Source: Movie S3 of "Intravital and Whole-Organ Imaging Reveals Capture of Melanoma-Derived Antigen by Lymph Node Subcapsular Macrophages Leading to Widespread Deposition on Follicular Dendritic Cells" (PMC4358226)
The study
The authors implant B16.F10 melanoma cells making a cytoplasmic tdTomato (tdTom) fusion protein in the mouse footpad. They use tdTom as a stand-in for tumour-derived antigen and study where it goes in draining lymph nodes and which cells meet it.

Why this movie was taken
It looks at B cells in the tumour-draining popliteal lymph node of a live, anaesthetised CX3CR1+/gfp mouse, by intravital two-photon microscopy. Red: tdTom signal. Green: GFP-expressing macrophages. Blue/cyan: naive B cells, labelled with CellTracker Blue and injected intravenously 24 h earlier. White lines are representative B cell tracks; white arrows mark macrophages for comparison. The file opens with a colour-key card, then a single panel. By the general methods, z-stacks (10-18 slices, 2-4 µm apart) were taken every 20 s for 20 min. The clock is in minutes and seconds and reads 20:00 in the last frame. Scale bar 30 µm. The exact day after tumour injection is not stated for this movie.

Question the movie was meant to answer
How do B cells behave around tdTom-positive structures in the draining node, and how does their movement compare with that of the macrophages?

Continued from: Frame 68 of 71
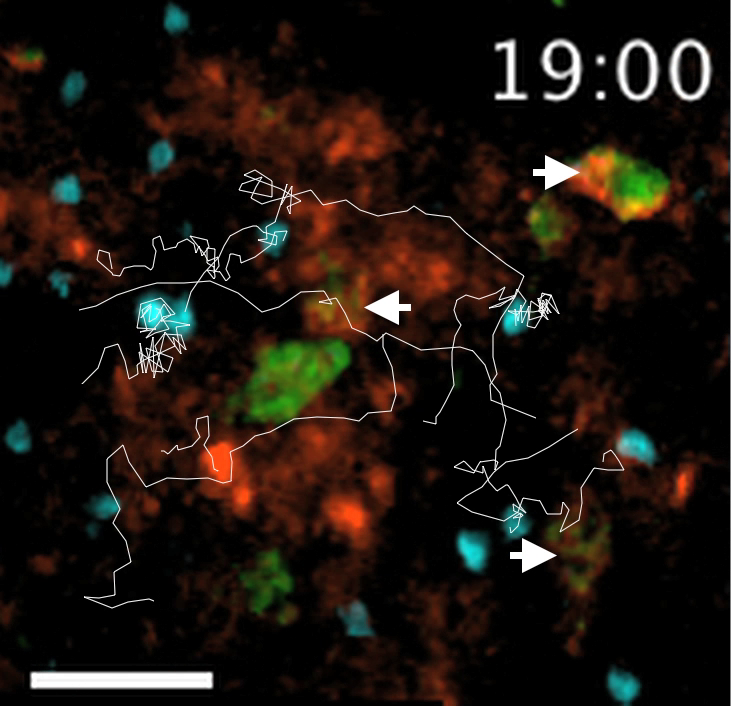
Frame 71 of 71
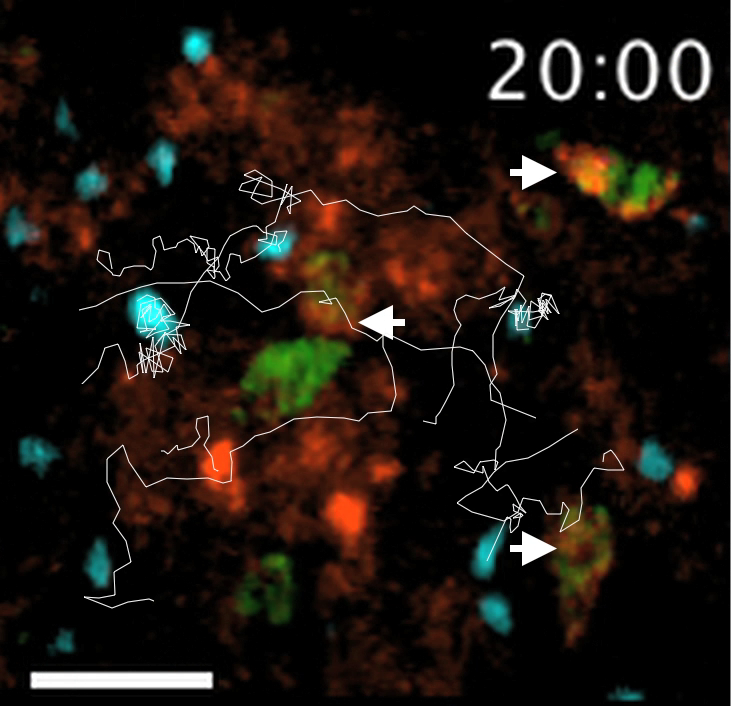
The recording ends with B cells still in stop-and-go searching and macrophages still reshaping at fixed sites. Beside the lower-right macrophage, a tracked B cell barely moves until 19:40, then stretches and covers about 7 µm by 20:00, while an untracked neighbour crawls about 11 µm over the minute. The elongation fits active crawling. The left pair stays pressed together or overlapping, and the centre and right tracked B cells move little. At right, another B cell drifts about 4 µm toward a compact tdTom body, ending close beside it.

The lower-right macrophage fills out into a tapered, tdTom-containing profile, confirming that it had not left. The upper-right profile again shows a gap between its tdTom-rich and GFP-rich parts, so whether it is one macrophage or two stays unresolved.

Over 20 min, B cells meet tdTom-bearing structures repeatedly but mostly briefly, with no clear carriage of tdTom. This leaves small-scale antigen sampling possible, but neither shown nor excluded.

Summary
In this tumour-draining node, largely sessile macrophages and GFP-negative bodies hold tdTom, and naive B cells crawl between them. At 0:00 tdTom already overlaps GFP in several macrophages, consistent with capture of tumour material before filming. During the first minutes B cells travel at roughly 5–15 µm/min, turn often, and pass along macrophage surfaces and tdTom bodies. About four gather at one tdTom-containing macrophage by 5:00, but most leave by 6:00. Another B cell stays against the lower-right macrophage for over three minutes, moving across it before departing by 12:00. After about 6:00 B cells cover less ground, typically about 6 µm in two minutes against about 11 µm before, and most tracked ones hover or pause by 11:00, with or without a visible macrophage, while some untracked ones still run. By 20:00 a pair at left remains together or overlapped. The central macrophage, meanwhile, reshapes while its centre stays within about 4 µm. Two macrophages at the left and right edges are lost from view by about 7:00, and from 6:20 the lower-right arrow marks a different macrophage. No B cell clearly carries tdTom away.

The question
The movie answers partly. B cells repeatedly approach, touch or overlap tdTom-positive structures, usually for seconds to a few minutes, then leave. They are more mobile than the macrophages: one track runs about 80 µm from end to end, whereas the central and upper-right macrophages mainly change shape in place (compare frames 16, 33, 53 and 71). Frames 21–29 show gliding, gathering and dispersal; frames 33–53 show the longest macrophage contact and its end. The contrast is not uniform, because several B cells become nearly stationary and the edge macrophages could have moved, retracted or left the imaged depth. Projected depth leaves true contact uncertain, and without a tdTom-free comparison or antigen-specific B cells, the movie cannot show attraction, recognition or antigen sampling.

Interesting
1. B cells slow after about six minutes, even away from GFP-positive macrophages. This could reflect stop-and-go searching, unlabelled stromal partners, or declining temperature or perfusion; fast cells also leave the imaged volume, so the surviving tracks favour slow ones. I am fairly sure of the smaller displacements, but not of their cause. Test it by tracking all cells in three dimensions, with temperature monitoring, and in tumour-free nodes.

2. Compact GFP-negative tdTom bodies stretch and round up again; one stays near its site while the other creeps about 8–9 µm over the movie. They may be living phagocytes or stromal cells holding antigen, or surviving tumour cells. The study's companion Movie S2 shows tdTom-positive structures with dendritic processes, and follicular dendritic cells retain B16F10 antigen in other work (PMC8995528). I am moderately sure they reshape, but unsure of their identity. Staining for CD169, F4/80, CD11c, follicular dendritic cell and melanoma markers, plus electron microscopy, would help.

3. One B cell apparently crawls about 10 µm over the lower-right macrophage before leaving. Macrophage surfaces may offer adhesive tracks or displayed antigen. Contact is likely, its function speculative. Thinner optical sections, integrin blockade, and comparison of tdTom-specific with non-specific B cells carrying a calcium reporter would separate these.

